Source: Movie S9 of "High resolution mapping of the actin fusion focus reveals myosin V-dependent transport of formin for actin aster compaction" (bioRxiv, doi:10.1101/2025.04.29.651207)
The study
The authors examine how proteins are organised at the site of cell-cell fusion in mating Schizosaccharomyces pombe, including the formin Fus1, which assembles linear actin filaments, and the type V myosin Myo52, a motor that moves along such filaments.

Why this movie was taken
Fus1 is normally made only during mating. Here, vegetative (mitotically growing) cells contain a chimeric Fus1 whose disordered region is replaced by a FUS low-complexity sequence with 27 extra arginines (Fus1ΔIDR-FUS LC-27R). This chimera forms foci outside mating, so formin and myosin can be watched together away from the fusion site. No drug treatment is stated. Left panel, green: Fus1 chimera tagged with sfGFP. Middle, magenta: Myo52-mScarlet-I. Right: merge, where overlap looks white. The panel colours are inferred from the tags; the panels carry no labels. Images were taken about every 600 ms (44 frames); playback is sped up 7.2-fold. No clock is printed. Scale bar 2 µm.

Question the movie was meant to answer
How do the Fus1 chimera foci and the Myo52 signal behave over time, each alone and relative to one another?

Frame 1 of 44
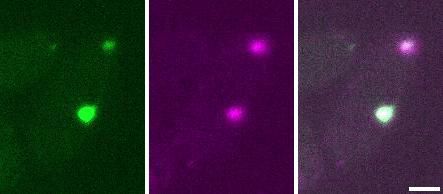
In mating fission yeast, the formin Fus1 nucleates and elongates linear actin filaments from their barbed ends at the cell contact site. Type V myosins such as Myo52 walk toward barbed ends, carrying secretory vesicles, so a Fus1 cluster should gather motor and cargo around itself, focusing the release of wall-digesting enzymes. Here that module is transplanted into mitotically growing cells: the chimera's FUS-derived sequence probably drives its clustering through weak multivalent contacts, and the experiment asks whether such clusters stay put, move or merge, and whether Myo52 follows.

At the start, the chimera is already condensed into discrete foci. Faint cytoplasmic signal outlines the cells, and the two main foci, about 4.6 µm apart, lie in one cell: one at its pole, the other near mid-cell along a flank. Myo52 is concentrated at both. Their composition differs: the mid-cell focus, roughly 1 µm across and saturating the detector, is rich in Fus1, whereas the polar one holds less than a third as much Fus1 but about the same Myo52. Motor accumulation therefore does not simply scale with formin amount; actin filament number or vesicle load may set it instead. A faint third Fus1 focus without clear Myo52 sits at the tip of a neighbouring cell. With wild-type Fus1 in mitotic cells, depolymerizing actin displaces Myo52 from the focus, and some clusters recruit none (PMC9671092), so Myo52 probably marks actin-bearing clusters here too. Actin is unlabelled, so overlap alone cannot show it.

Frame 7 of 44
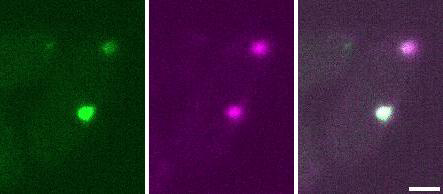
Over these 3.6 s both main assemblies persist within their shared cell, and each keeps its Myo52. The Fus1-rich mid-cell focus hardly moves, and the polar pair shifts by only 0.1–0.2 µm, formin and motor together, so they stay about 4.5 µm apart with no sign of merging yet. Stable overlap across successive frames makes chance crossing unlikely. It fits either motors held at barbed ends of filaments made by the chimera or both proteins bound to a shared structure. Individual motors may still be exchanging, which steady brightness cannot reveal.

The faint Fus1 focus at the tip of the neighbouring cell, still without a clear Myo52 partner, drifts roughly 0.25 µm, mostly in the later frames. A small cluster may diffuse more freely than one tied into an actin–motor network, but this displacement is too short to separate diffusion from transport, and a cell boundary keeps it from interacting with the other two. In the cell that holds the main foci, Myo52 outside them appears only as weak specks lasting a frame or two, possibly passing vesicles but close to noise. The Fus1-rich focus keeps its angular outline, so it has not rounded up.

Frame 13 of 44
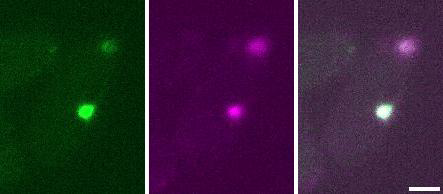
The two Fus1–Myo52 assemblies now behave differently. The polar one dims and spreads in both channels, Fus1 already by frame 8 and Myo52 most clearly from about frame 10, so that its Myo52 peak, equal to the other's at the start, is now about 40% weaker. The mid-cell assembly keeps its Myo52, although its Fus1 footprint shrinks by about a fifth around frames 9–10 and then recovers. Photobleaching should have weakened the motor in both. The polar assembly is probably moving out of the focal plane, with formin and motor travelling together, and a small focus shift affecting the whole cell may contribute; saturation of the mid-cell Fus1 would hide modest dimming there. Loosening of the cluster or release of motors is an alternative that a single plane cannot exclude. The assemblies have closed at most about 0.1 µm, so directed approach has not begun.

The faint Fus1 focus in the neighbouring cell, still lacking clear Myo52, shifts about 0.3 µm in a different direction from before. That suggests confined, diffusion-like wandering rather than steady transport, although its weak signal makes the path uncertain.

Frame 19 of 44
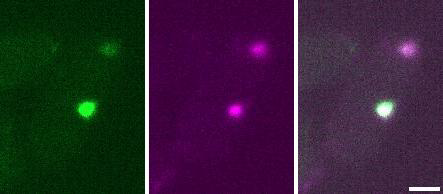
The two Fus1–Myo52 assemblies have begun to draw closer, each keeping its motor. The polar one drifts gradually inward from its cell end, and the Fus1-rich mid-cell one starts moving toward it clearly only from about frame 17, cutting their separation by roughly 0.3 µm to about 4.1 µm. Opposed movement inside cells whose outlines stay still rules out stage drift as the cause. Myosin pulling on actin filaments from the other cluster could produce it, but so could random wandering over such a short distance.

At frame 19 the mid-cell focus's Myo52 sits about 0.1 µm behind its Fus1, perhaps trailing it or reflecting a delay between channel exposures. The polar Myo52 fluctuates between diffuse and compact, ending compact while Fus1 stays dim. Shared defocus alone explains this less neatly than before.

The faint Fus1 focus in the neighbouring cell barely moves. A blurred Myo52 streak at the end of another neighbouring cell lacks a matching Fus1 focus. Myo52 normally reaches the growing poles of vegetative cells along cables made by the formin For3 (PMC3386988), so this is probably the motor's ordinary location rather than an effect of the chimera.

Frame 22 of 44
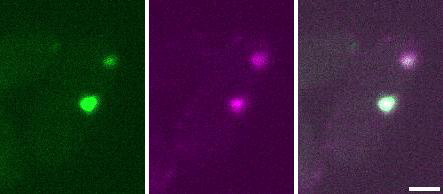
The two Fus1–Myo52 assemblies are now being brought together quickly: in 1.8 s their separation falls from about 4.1 to 3.1 µm. The Fus1-poor polar assembly covers about 0.75 µm, its steps lengthening from roughly 0.2 to 0.3 µm per frame, while the Fus1-rich one advances about 0.4 µm toward it. This sustained, opposed movement makes random wandering much less likely than it seemed at frame 19. The polar assembly travels away from the pole, along the cell flank. In vegetative cells, Myo52 normally moves toward the poles on cables assembled there by For3 (PMC3386988), so cables from the near pole would not pull it this way. A probable mechanism is Myo52 on one cluster pulling in filaments whose barbed ends are held by the other, although a cable from the far pole could carry the polar cluster; the smaller partner moving farther fits lower drag. The cell outlines stay still, which excludes field-wide drift.

Myo52 tends to lag its Fus1 by about 0.1 µm in both assemblies, on opposite sides, so fixed channel misalignment is not the cause; sequential exposure could be. The smaller assembly's Fus1 becomes sharper, perhaps returning to focus, but its Myo52 remains about 30% below the start, so some motor may have left. The clusters remain clearly separate.

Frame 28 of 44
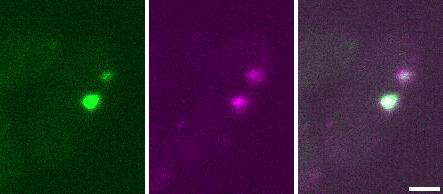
The two assemblies keep converging, but more slowly: their separation falls from about 3.1 to 2.0 µm in 3.6 s, at roughly 0.3 µm per frame until frame 24, then mostly about 0.1. The Fus1-rich assembly advances about 0.2 µm early and then nearly stalls, while the smaller one keeps approaching along the cell flank. The early closing rate, near 0.5 µm/s, is within reach of Myo52, whose cargoes travel at about 1.2 µm/s on cables (PMC3386988). Slowing could reflect fewer engaged motors or rising resistance as actin crowds the gap, although motion in depth would also shorten the apparent steps. The clusters have not touched.

Myo52 stays with both. In the smaller assembly it shifts to one side of Fus1 at frame 25, becomes compact, then broadens again. A faint Myo52 tail appears behind it from frame 26, perhaps motors on trailing filaments, and weak Myo52 remains along the pole that the assembly left. In the Fus1-rich assembly Myo52 lags Fus1 by about 0.1 µm while it moves and by little when it stalls. An exposure delay would produce a lag of this kind, but the faster, smaller assembly lags less here, so one fixed delay does not explain both.

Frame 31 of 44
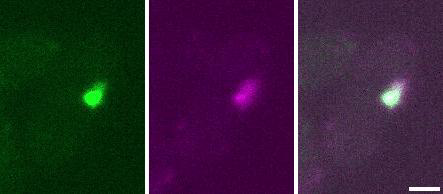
The two assemblies make contact, and their motor pools become continuous. The approach quickens again: Fus1 separation falls from about 2.0 to 1.4 µm in one frame, the fastest step so far at nearly 1 µm/s, then to 1.1 µm at frame 30. The slowing was therefore a pause, not lasting resistance near contact. The smaller assembly again covers most of the distance, while the Fus1-rich one shifts about 0.2 µm toward it before they touch. Intermittent engagement of Myo52 with the partner's filaments could produce this stop-and-go pull; short-range cohesion between the chimera clusters could help only once they meet.

Myo52 stays in two compact peaks until frame 30, then forms one broader, dimmer streak at frame 31. The Fus1 signals touch at frame 30 and join into a teardrop at frame 31, with its narrow, Myo52-rich end where the smaller cluster arrived; the Myo52 centre lies about 0.15 µm toward that end. This persisting asymmetry means that the contents have not visibly mixed: the clusters may have docked through intermingled actin or begun to coalesce.

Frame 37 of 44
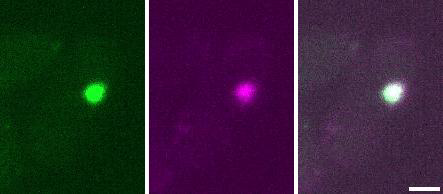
The docked assemblies now merge into one compact Fus1–Myo52 cluster. The Fus1 teardrop shortens from about 1.8 to 1.6 µm while widening from about 1.2 to 1.4 µm, with most of the rounding done by frame 33, little more than a second after contact, and only slight smoothing afterwards. The joint body, including its far edge, also shifts about 0.3 µm toward the side the smaller partner came from, then stops, as expected if the two pulled into each other rather than one being absorbed in place.

Myo52 gathers more slowly: its streak is still broad at frame 33, becomes compact by frames 34–35, loosens briefly, and ends as a single bright peak centred on Fus1 to within about 0.1 µm. Its total signal hardly changes through the merger, so the two motor pools have combined and condensed, with no sign of much new recruitment. Motors probably walk inward along filaments whose barbed ends are now pooled, tightening the cluster. Liquid-like coalescence of the chimera could round it too: the related unmodified FUS sequence forms liquid condensates and can replace Fus1's own disordered region during mating (PMC9671092). Saturated Fus1 hides whether contents mix.

The union outlasts several seconds of small focus changes, so defocus did not create it.

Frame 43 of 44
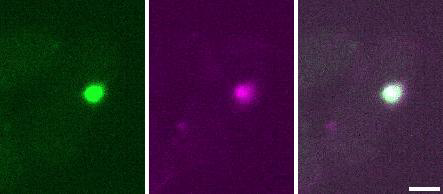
The two assemblies have become one stable cluster: 7 s after contact, the merged Fus1 body has neither split nor relaxed back. Over this interval it stays about 1.3 µm across and moves less than 0.1 µm, so the directed motion ended once the clusters joined. That is expected whether they pulled on each other or simply coalesced, so the stop does not tell the two apart. It does show that nothing else in this cell, such as cables leading to its poles, now moves the cluster appreciably. Its outline still varies slightly between rounded and oval, too little to show further relaxation.

Myo52 remains on the merged cluster but alternates between broad and compact, with its peak moving about 0.1 µm around the Fus1 centre. Motors or vesicles may be rearranging there, although small focus changes could contribute.

About 4.5 µm away, on the opposite flank of the same cell, a weak Myo52 signal that had lingered since about frame 28 roughly doubles by frame 40 into a spot that persists almost in place without visible Fus1. It may mark motors on actin made by another formin, or a vesicle cluster. The faint Fus1 focus, still without clear Myo52, stays at the tip of its own neighbouring cell, where it could not have joined this merger.

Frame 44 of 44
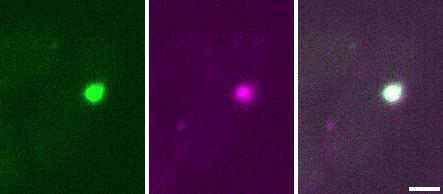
The merged Fus1–Myo52 cluster is essentially unchanged in this last 0.6 s. Fus1 stays in place as one body about 1.3 µm across, and Myo52 returns from broad to compact, still centred within about 0.1 µm of it. This is the same fluctuation as before, not new recruitment. The Myo52-only spot on the opposite flank also persists.

Over the whole movie, two chimera clusters in one cell, each carrying Myo52, closed a gap of about 4.5 µm, fused and stayed joined. The faint focus without clear Myo52 cannot serve as a comparison, because it belongs to a neighbouring cell. The fast, opposed approach fits motor-driven pulling along chimera-made actin, followed by coalescence. It remains a correlation from one fusion event, because actin is unlabelled and Myo52 was not removed. Carriage along existing cables is a real alternative: elsewhere in this study a single Fus1 focus with Myo52 travels about 3 µm at roughly 0.7 µm/s without a comparably bright Fus1 partner meeting it (Movie S4), and a Fus1 dot is seen moving on a labelled actin cable (Movie S6). What those do not supply is a simple reason for two clusters to move toward each other at once.

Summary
Fus1 assembles linear actin filaments, along which Myo52 walks toward their barbed ends. A formin cluster should therefore collect motors, and motors bridging two clusters could pull them together. Here, two chimera foci in one cell start about 4.6 µm apart, one at a pole and one near mid-cell, each with Myo52; the polar one has much less Fus1 but comparable motor. They stay nearly in place for about 10 s, then converge from both sides at about 0.3–0.4 µm per frame (11–14 s). After a slower phase at about 14–16 s they close again, with the fastest single step (about 0.5 µm in 0.6 s) near 16.5 s, make contact at about 18 s, and round up mostly within little more than a second. From start to finish, the smaller assembly moves about 3.2 µm and the Fus1-rich one about 1.4 µm. Myo52 becomes compact slightly later than Fus1, its total hardly changing through the merger, and the joint cluster remains single and nearly stationary until 25.8 s. Motor-driven pulling followed by coalescence is the likely mechanism, but actin is unlabelled.

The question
The movie answers the descriptive question clearly for this pair. The Fus1 chimera foci persist, move toward each other and fuse (apart in frames 1–19, converging in 19–30, touching at 30–31, compact by 33–37, stable to 44). Myo52 forms matching foci that persist, vary between compact and broad, and merge as well. Relative to one another, the two signals overlap and travel together, with small transient offsets of about 0.1 µm. In this cell every clear Fus1 focus carries Myo52, but weak Myo52 also sits elsewhere without visible Fus1; the faint Fus1 focus without clear Myo52 belongs to a neighbouring cell and says nothing about which foci can be drawn in. Whether Myo52 causes the movement is answered only partly. With wild-type Fus1 in mitotic cells, removing actin leaves the focus but displaces Myo52 (PMC9671092), which makes actin-dependent recruitment likely, yet one event without motor or actin perturbation shows correlation. Movie S10 shows further convergent foci, so the behaviour is not unique to this cell.

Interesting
1. Myo52 does not scale with Fus1: in frame 1 the Fus1-poor focus holds about as much motor with less than a third of the Fus1. Filament number or vesicle load may set recruitment. Confidence is moderate, given focus changes and saturated Fus1. Unsaturated z-stacks with an actin and a vesicle marker would test this.

2. The smaller focus moves away from its pole while the larger moves toward it, in a fast, slow, then fast sequence (frames 20–30). Vegetative For3 cables normally carry Myo52 toward poles (PMC3386988), so the outward-facing cables of the near pole would not pull the smaller focus inward. This favours filaments made by the partner, with intermittent motor engagement, but a cable from the far pole remains possible: in Movie S4 a single focus with Myo52 travels about 3 µm without a comparably bright partner. Confidence is moderate for the pause, since motion in depth could mimic it, and low for its cause. Fast volumetric tracking with labelled actin, with or without Myo52, latrunculin A or For3, would separate these.

3. A weak Myo52 spot without visible Fus1 sits on the opposite flank of the same cell from about frame 28 and roughly doubles by frame 40. It may mark a landing site on actin from another formin, such as For3, or a vesicle cluster. Confidence is good that the spot is real and low for its identity. Imaging For3 and a vesicle marker, and repeating in for3Δ cells, would distinguish these.

